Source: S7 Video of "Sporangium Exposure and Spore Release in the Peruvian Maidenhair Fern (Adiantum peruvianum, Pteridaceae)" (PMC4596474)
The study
The authors examine spore liberation in greenhouse-grown Adiantum peruvianum, using time-lapse and high-speed filming and microscopy. A sporangium is about 310 µm long, on a thin stalk, and carries a row of annulus cells. As it dries it splits into an apical cup and a basal cup (on the stalk side), joined by the annulus; spores are about 50 µm across.

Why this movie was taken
To resolve the fast movement of a single sporangium and its spores. The sporangium was gripped at its stalk with tweezers and adjusted vertically, at 22-25 °C and 50-60% relative humidity. Unstained greyscale light imaging, one view, 100,000 fps (10 µs per recorded frame). The original 140 x 32 pixel film was enlarged without interpolation, so pixels look blocky. A time label in µs was added, and the second part is played back much more slowly. No scale bar or structure labels are visible in the two frames supplied.

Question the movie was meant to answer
How do the annulus, the two cups and the spores move during the fast phase, and on what timescale?

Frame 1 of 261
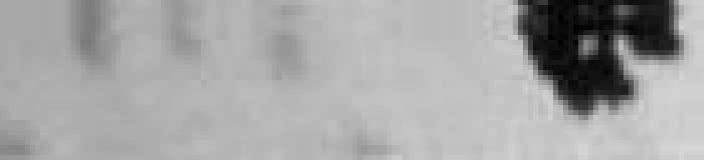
The filmed system is a drying fern sporangium, a water-driven catapult about 310 µm long. Its annulus is a row of dead cells which, as known from other leptosporangiate ferns, have thin outer walls and stiff, thickened inner and radial walls. As water evaporates through the outer walls, the water left in each cell clings to the walls and pulls them inward. The outer side of the annulus shortens, so the row straightens and bends backward, splitting the capsule and carrying the apical cup, with most of its spores, away from the basal cup on the stalk. The bent walls store elastic energy until the stretched water cavitates (in ferns at roughly -9 to -20 MPa, PMC4959704). The annulus then springs forward, too fast for ordinary video, and the spores are thrown out. At 10 µs per recorded frame, the movie can test how far and how quickly the cups travel, and when the spores leave.

Here the sporangium appears to be open and probably cocked, before release: its dark silhouette is sharp-edged and no distinct spore is in flight. In gripped, cocked sporangia of this species the annulus is bent back so far that the apical cup lies up beside the stalk. The small bright gap inside the silhouette is therefore probably open space between stalk, basal cup and bent-back apical cup, not a hole in the wall. Part of the sporangium lies beyond the field, and one frame cannot show whether it is still.

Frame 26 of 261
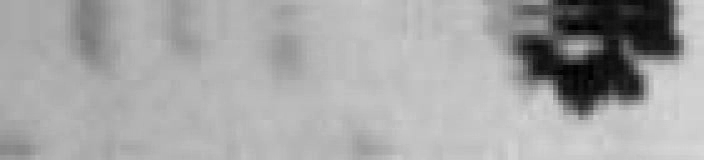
The sporangium holds still, then begins to move abruptly, so it was indeed cocked at the start. Its outline stays fixed up to frame 25, as expected if a straight-to-reversed annulus is held back by water under tension, and is deformed in the very next frame. The smooth flank has broken into separate dark pieces with a blurred fringe reaching outward. The bright gap has widened and the lower mass has shifted slightly, while the lobe on the opposite side keeps its place. The sporangium is therefore deforming rather than swinging as a whole on its stalk.

The likely trigger is cavitation: vapour bubbles form in annulus cells, the water lets go of the walls, and the stored elastic energy drives the recoil. The bubbles themselves are not resolved. The onset fits within a single movie frame, which is 10 µs if this part shows every recorded frame. The blurred flank is probably the apical cup with its spores starting to swing off the stalk side; none is clearly in free flight yet.

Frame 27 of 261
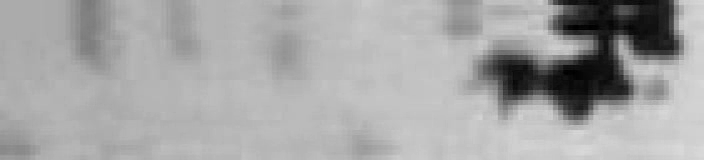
The annulus is closing, and the apical cup it carries swings outward and down. In a single movie frame the enclosed gap has opened to the outside, leaving the lower mass joined to the held upper part by a narrow dark bridge and to the outer piece by a thinner neck. This matches other gripped sporangia of this species: stalk (bridge), basal cup (lower mass), annulus (neck) and apical cup (outer piece), so these identities are probable. The widening gap lies behind the annulus, on its back side, and it widens because the cup leaves its bent-back position beside the stalk. The cup's free side turns toward the mouth of the basal cup, as expected for an annulus springing back toward its closed shape.

The first candidates for free spores appear: a faint patch beside the upper part lies farther out than the haze seen there before, and a small grey body shows next to the basal cup on the other side. Both are pale, so motion blur or defocus could disguise wall fragments as spores. Blur along the edge of the apical cup shows that it is still moving.

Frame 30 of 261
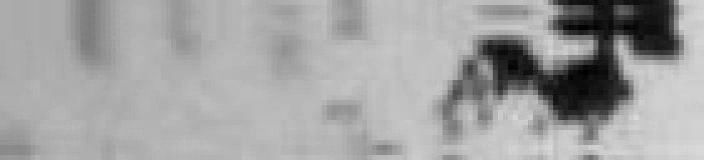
Spores are now being released, and the outer piece looks like the moving carrier that throws them. The two pale bodies flagged earlier were indeed free. The upper one keeps travelling outward by roughly its own width per movie frame without visible slowing, as expected for ballistic flight, while the one on the other side leaves the field. More bodies emerge ahead of the outer piece and fly away from it. Without a scale or confirmed frame spacing, I cannot convert this to speed.

The outer piece thickens but hardly advances, then breaks up: grey clumps stream outward while a dark arch stays attached and swings back toward the upper part. This probably means the carrier, plausibly the apical cup, slows or turns and its spores carry on by inertia. A few fragments also hang from the lower mass. The upper lobes stay fixed, supporting their being on the gripped stalk side. The arch could be emptied cup wall or annulus.

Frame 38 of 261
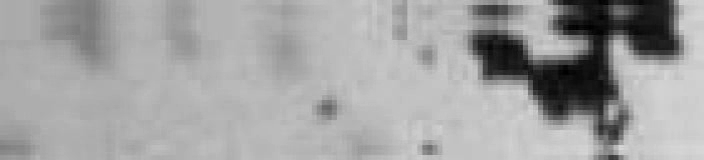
The annulus has overshot its closing stroke, and the apical cup now swings back while its remaining spores fly off. The clumps streaming from the arch resolve into separate rounded bodies by frame 31, so most were spores rather than wall. The early spore seen in flight crosses the field at a nearly constant rate. A later one moves at a little under half that rate, also steadily, and the last pair beside the cup creep outward more slowly still. Drag alone does not easily explain this ranking, since the two faster spores show little slowing. More likely, each spore keeps the speed its part of the cup had when it let go.

The cup becomes compact, its hanging limb is foreshortened, and it keeps lifting back toward the upper part, by more than a spore width since the closing stroke ended. This is elastic rebound of the annulus rather than settling: the spring, relieved of most of its load, bends partly back again. Beneath the basal cup, a thin strand elongates and opens into a loop, probably clinging spores of that cup, though torn wall is possible. The gripped lobe stays fixed.

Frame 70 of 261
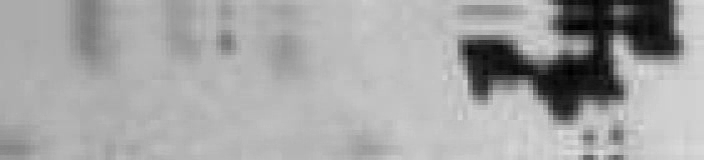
The annulus is ringing like a damped spring while spores already launched coast on their own momentum. The apical cup hangs back at first, then swings forward again, nearer the closed shape, from about frame 43 to frame 60, and drifts part of the way back by frame 70. At 10 µs per frame this second forward stroke comes about 300 µs after the first and is much smaller. The cup's hanging limb reappears as it swings forward, so it is wall that rotates with the cup. No burst of spores accompanies the stroke, so elastic bounce explains it better than a new cavitation.

One spore crosses a little less than its own diameter per movie frame until it leaves the field near frame 59. The other advances at roughly 40% of that rate and is still in view. Neither slows by more than a few percent, so over this distance drag takes little of their speed, supporting the idea that speed was set at release.

The basal cup also releases bodies, more gently: the strand and loop beneath it break into small rounded bodies, and by frame 70 two hang clear of it, drifting away very slowly. These were probably clinging spores, though wall scraps remain possible. The gripped lobe stays fixed.

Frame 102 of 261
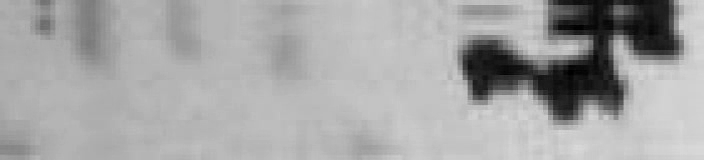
The annulus has spent most of its spring energy: the apical cup no longer swings visibly but creeps slowly forward, in the closing direction. In this species the fast recoil is known to be followed by a slow return of the annulus, and this creep may be its beginning. The slow spore crosses most of the remaining field and is still inside it, close to the edge, at frame 102. Its pace drops by roughly 10% over this stretch, so drag in still air is just becoming measurable. The two late bodies beneath the basal cup drift much more slowly and are gone from view by about frame 91, fitting detachment from a nearly stationary support.

Between the upper part and the basal cup, a slender strand spans the gap from about frame 72, then fades and disappears by frame 97. It is probably a loose wall flap or clinging spores swinging through the gap. The basal cup then extends a small limb. Nothing resembles a second throw, and the gripped lobe remains fixed.

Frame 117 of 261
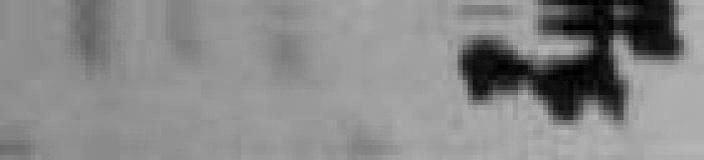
The sporangium is now creeping rather than springing, and the last spore followed in flight departs. It leaves the field around frame 110, still moving at nearly the pace it has kept throughout, with only slight loss to drag over this distance. A faint mark level with it at the border of the field is an edge artefact, which also appears above the apical cup, so it is not a companion spore.

The upper part extends outward over the gap, where the slender strand had been, by up to about a spore's half-width, and stops by about frame 112. The small limb of the basal cup lengthens and darkens. Both fit loose wall or clinging spores swinging slowly. The apical cup, its neck and the gripped lobe hold almost still. In another fern, *Polypodium*, rapid annulus recoil is followed by slower relaxation limited by water moving through the walls; any such return of the annulus here is too slow to show clearly in this interval. No new spores are shed. The late overall dimming is a fade, not drying.

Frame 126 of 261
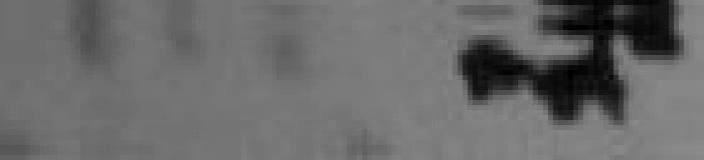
The sporangium has come to rest on the timescale of this interval, though only its first few frames can show it. Up to frame 121 the film is still running, and the apical cup, narrow neck, basal cup and gripped lobe all keep the same outline; the small extension of the upper part does not continue. The recoil, its rebound and the unfolding have therefore stopped or become too slow to show within about 40 µs. From frame 122 the last image is held while it darkens, so its stillness says nothing about the annulus. The annulus has probably given up most of its quickly released elastic energy. Any further shape change would likely depend on slower water movement through the walls, which a clip this brief cannot test.

No spore leaves the sporangium or crosses the field. The faint smudges far from it stay in place and are not spores in flight. The brightness recovers by frame 121 before the image darkens again; with the outline unchanged, this is lighting or editing, not drying.

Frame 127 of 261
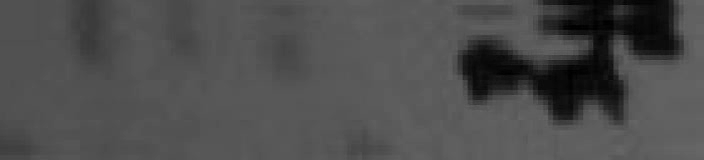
The sporangium shows no further movement: the apical cup, its narrow neck, the basal cup, the bridge beside the gap and the gripped lobe all keep their outlines, and no spore leaves or crosses the field. The parts stay joined, with the gap behind the annulus still open.

The whole field darkens evenly, sporangium and empty background alike, which is an editing fade rather than drying. The fade is laid over a held image, so this stillness carries no information about the annulus. The earlier slowing, seen while spores were still in flight, remains the evidence that the quickly released elastic energy was nearly spent.

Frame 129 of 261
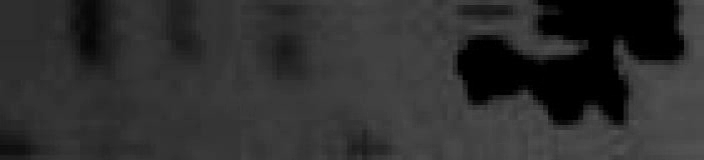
The sporangium shows no biological change over these two frames. The apical cup, basal cup and gripped lobe stay in place and joined, the gap behind the annulus remains open on the same side, and no spore leaves or crosses the field.

The neck and the bridge beside the gap look thicker, and the gap looks slightly narrower, which could be taken for the annulus bending back toward its cocked shape. More likely, the deepening fade pushes the half-dark edges of the walls to black: every dark part swells outward at once, on all sides, whereas a bending annulus would carry one cup relative to the other. The faint smudges across the field darken too but keep their positions, so they are not newly launched spores.

These frames therefore say nothing further about remaining elastic energy or water loss in the annulus.

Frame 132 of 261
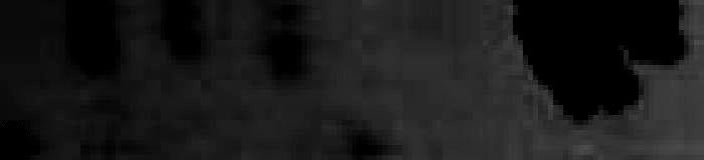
The sporangium is back in its cocked state only because the film has restarted: a cut after frame 130 begins what is probably the slower second part. The annulus did not pull the cups together again. Outer carrier, neck and open gap vanish together, replaced by the compact capsule with its unbroken, sloping flank, as before the throw. The gripped lobe and the faint smudges keep their places, so this is probably the same recording, and the smudges are background rather than spores.

Before and after now sit side by side. The recoil left the gripped lobe almost unmoved, threw the carrier out beyond the original flank and opened a gap behind it, fitting bending within the sporangium rather than a swing on its stalk. At this earlier moment the annulus is probably still held bent by stretched water, with its elastic energy unspent. No spore is in flight, and the darkness still hides fine wall detail.

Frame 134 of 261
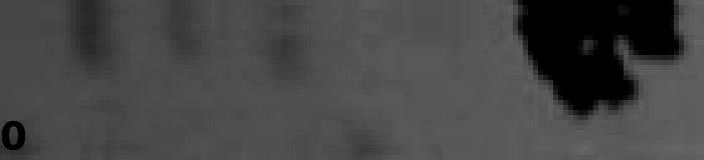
The sporangium is still cocked at the start of the event: the clock now reads 0 µs and stays there through both frames in which it appears. The capsule, its sloping flank and the gripped lobe keep their positions, and no spore is in flight. With no recorded time elapsing on the clock, this stillness cannot show how steadily the annulus is being held. It probably remains bent by stretched water, with its elastic energy unspent.

As the picture fades in, a small light spot emerges inside the dark silhouette and the notch beside the gripped lobe looks deeper. Neither is a new tear: the spot brightens in place while the dark edges retreat slightly all round, so this is not drying shrinkage either. The spot is probably light passing between the stalk and the bent-back apical cup, fitting a capsule already split and everted before the throw. The clock should now allow the recoil to be timed.

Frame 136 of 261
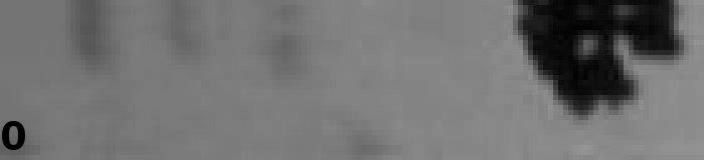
The sporangium is still cocked and has not visibly moved. The clock reads 0 µs throughout, so no recorded time separates these frames, and their stillness says nothing about how steadily water tension is holding the annulus. The sloping flank, lower tip and gripped lobe keep their places, and no spore is in flight.

The returning light makes the starting state easier to read. The small opening inside the silhouette brightens in place, as does the notch beside the gripped lobe, while the rest stays too dense to separate wall from spores. The opening is the enclosed gap that widened and broke through to the outside during the first showing of the throw. It is probably the space left between the stalk and the bent-back apical cup, so its widening measured the cup swinging away from the stalk rather than a tear growing in the wall. Its apparent growth here comes from the fade-in, not from further drying.

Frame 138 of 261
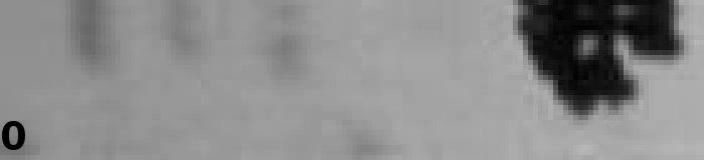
The sporangium is still cocked and does not visibly move: the sloping flank, both lower tips and the gripped lobe keep their outlines, and no spore is in flight. The clock stays at 0 µs, so this is the same recorded instant growing brighter, and it cannot show whether the annulus is losing more water or how near it is to cavitation.

With more light, the opening inside the silhouette stands out as a small enclosed hole, separated from the notch beside the gripped lobe by a narrow dark strip. A fainter pale patch lies above the notch. The strip lies where the narrow bridge between basal cup and held upper part was seen after the first throw, so it is probably the stalk seen side-on, with hole and notch lying on either side of it. On that reading the sloping flank beyond the hole is the annulus and apical cup bent back toward the stalk, though the silhouette cannot separate wall from spores.

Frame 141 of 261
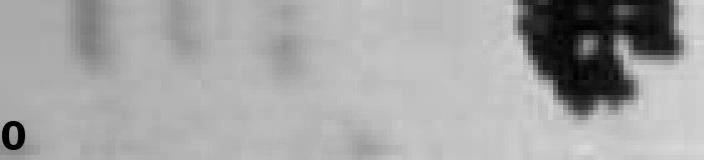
The sporangium is still cocked and does not visibly change: the sloping flank, lower tips, enclosed hole and gripped lobe all keep their outlines, and no spore is in flight. The clock remains at 0 µs while the fade-in nears its end, so this stillness gives no information about water tension in the annulus or how close it is to cavitation.

The narrow dark strip between the hole and the notch beside the gripped lobe is unbroken, as expected if it is the stalk that holds the basal cup. The hole and notch brighten along with the background, as open space on either side of it would, while the capsule around them stays almost black. That part is probably cup wall and packed spores overlapping along the line of sight, which would hide both the annulus cells and the spore load in this silhouette.

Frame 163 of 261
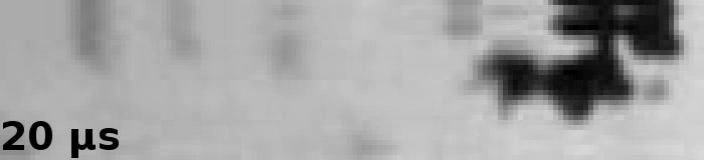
The sporangium fires within one 10 µs exposure step: it is intact at 0 µs, has deformed by 10 µs, and is shedding probable spores by 20 µs. Each time is held for several movie frames, so the motion occurs in only two jumps.

In the first, the outer flank breaks up and the enclosed hole widens. In the second, the apical cup has swung off the stalk side and downward, so the hole opens outward behind it, and its leading edge advances farther than before, probably because the recoil began partway through the first interval or is still accelerating. The gripped lobe stays put, and the dark strip persists as the narrow bridge, fitting a stalk that holds the basal cup while the annulus closes.

These states match frames 26 and 27, so the first showing ran at 10 µs per movie frame. A leading body moves about two spore widths in 10 µs, using the sharp spores of the first showing as a ruler; at 50 µm each that is near 10 m/s. A review gives 2.4 ± 1 m/s, at most 5.0 m/s, for this species and about 10 m/s for *Polypodium* (PMC4959704), so the ruler may be off or this pale body may be a light scrap. Such speed fits cavitation releasing stored elastic energy, although the annulus cells and bubbles remain unresolved.

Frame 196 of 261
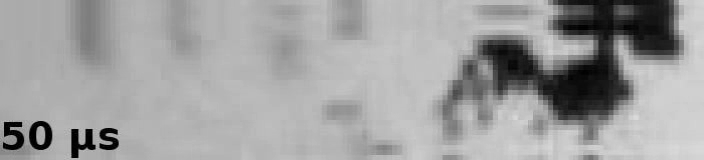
The annulus completes its closing stroke in about 30-40 µs and then rebounds, while the spores continue by inertia. The outer edge of the apical cup advances slightly by 30 µs and barely moves by 40 µs. By 50 µs the cup has jerked back, away from the closing direction, by about a spore width, and has become a dark arch as grey clumps, mostly spores, stream off its outer side. Bulk release therefore coincides with the braking and reversal of the cup. The narrow neck, probably the annulus reaching the end of its stroke, limits the cup's travel.

The first spore candidate covers nearly two sharp spore widths every 10 µs, about 9-10 m/s if a spore is 50 µm across. Two bodies shed between 30 and 40 µs move as fast or slightly faster, so speed does not simply fall with release order. The body on the other side exits by 50 µs, and fragments appear beneath the basal cup, probably spores jolted loose from it. The gripped lobe stays fixed. The clock confirms 10 µs per frame in the first showing.

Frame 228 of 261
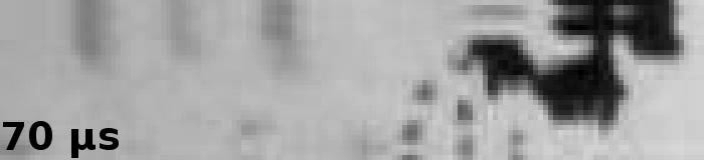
The spore load of the apical cup now comes apart into separate spores. The clumps streaming off the cup at 50 µs have become distinct rounded bodies by 60 µs, and the strands are thinning out by 70 µs. The cup stays in its rebounded position, moving outward only slightly at 70 µs, so these spores probably peel away by inertia as contacts between them break. Its hanging limb persists as they separate, so that part is probably cup wall.

Release is graded. The clearest early spore keeps a nearly constant pace, while those near the cup appear to move about half as far per 10 µs, though neighbours are hard to match. Bodies beneath the basal cup drift more slowly still, as expected for a cup that was only jolted while the other was thrown.

The sharp spores near the cup, taken as 50 µm, put the early spore at about 9-10 m/s and the nearer ones at about 4 m/s, uncertain by perhaps twofold. The gripped lobe stays fixed, and the neck still joins the two cups.

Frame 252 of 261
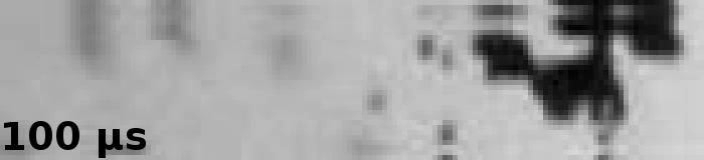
The rebounding annulus carries the apical cup farther back, while its last spores separate gently. The cup's outer edge reaches farthest near 80 µs, and by 100 µs the cup has drawn slightly inward and lifted back toward the upper part by about half a spore width, against the closing direction. Its hanging limb shortens between 80 and 100 µs and no new body leaves its tip, so the limb is probably wall turning with the cup rather than shed spores. Damped elastic rebound of the unloaded annulus fits both changes.

Two bodies peel off beside the cup by 90 µs and move at about half the rate of the mid-speed spore. That spore holds roughly 4 m/s, if 50 µm wide, while the faster early bodies cover more than twice its distance. Each spore thus seems to keep its launch speed.

Beneath the basal cup, a strand thins and breaks into small bodies, probably spores clinging to that cup. The gripped lobe stays fixed.

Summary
The drying fern sporangium works as a water-driven catapult. Evaporation bends the annulus back and stores elastic energy in its walls; cavitation of the stretched water probably releases it, though neither annulus cells nor bubbles are resolved. By comparison with other films of gripped sporangia from this study, the narrow bridge is probably the stalk, the lower mass the basal cup, the neck the annulus and the outer piece the apical cup. The first showing runs at 10 µs per frame, and the second replays its first 100 µs slowly with a clock.

The sporangium is still at 0 µs (through frame 25). By 10 µs its flank deforms, and by 20 µs the apical cup has swung off the stalk side and the first bodies fly. The closing stroke ends at 30-40 µs and the cup jerks back by 50 µs as its spore mass streams off, separating at 60-70 µs; a last pair peels away by 90 µs. The cup stays back until about 170 µs, swings forward again to about 340 µs, retreats a little by about 450 µs, then creeps slowly forward. The basal cup sheds spores gently over several hundred µs. The last tracked spore leaves near 850 µs (frame 110). The live film ends at frame 121; the fade after it is over a held image.

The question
The movie answers this well for timing: onset within one 10 µs step, closing stroke in 30-40 µs, and most apical-cup spores leaving by inertia at 40-90 µs as the cup brakes and reverses (frames 26-34; clocked, frames 163-252). The apical cup closes, rebounds and rings with a period near 300 µs (frames 28-70), while the gripped side stays fixed, so bending is within the sporangium. The gap that widens lies behind the annulus, so its opening is part of this closing movement.

It is weak on mechanism. The silhouette hides annulus cells and cavitation, and part of the cocked sporangium lies outside the view. With 50 µm spores as a ruler, speeds run from about 1.5 to 9-12 m/s, perhaps uncertain twofold. A review lists 2.4 ± 1 m/s, at most 5.0 m/s, for this species (PMC4959704); the slower spores fit, the fastest pale bodies do not. Slow annulus return outlasts the clip.

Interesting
1. Spores leave at graded speeds, roughly 9-12, 4 and 1.5 m/s, and slow little. The slowest tracked spore loses about 10% over 0.6 ms, about what air drag should take from a 50 µm sphere. Spores may inherit different cup speeds, spreading their landing distances. Fairly sure of the speeds' ranking, less of the cause. Test: track every spore at higher resolution and map landing distances.

2. The annulus rings like a damped spring: forward strokes end near 35 and 340 µs, with a rebound between, and the cup's limb shortens and reappears in step. Bulk release comes at the first reversal. Another film of this study, of a sporangium in situ, rings at a similar period. High confidence in the motion; whether annulus or stalk flexes is open. Test: film from two angles with annulus cells resolved, loaded and emptied.

3. The two cups seem to release spores differently: fast from the apical cup, and slow from the jolted basal cup, including one body thrown to the other side. Basal-cup spores could fall near the parent. Moderate confidence; some bodies could be wall scraps. Test: count spores left in each cup and vary humidity.

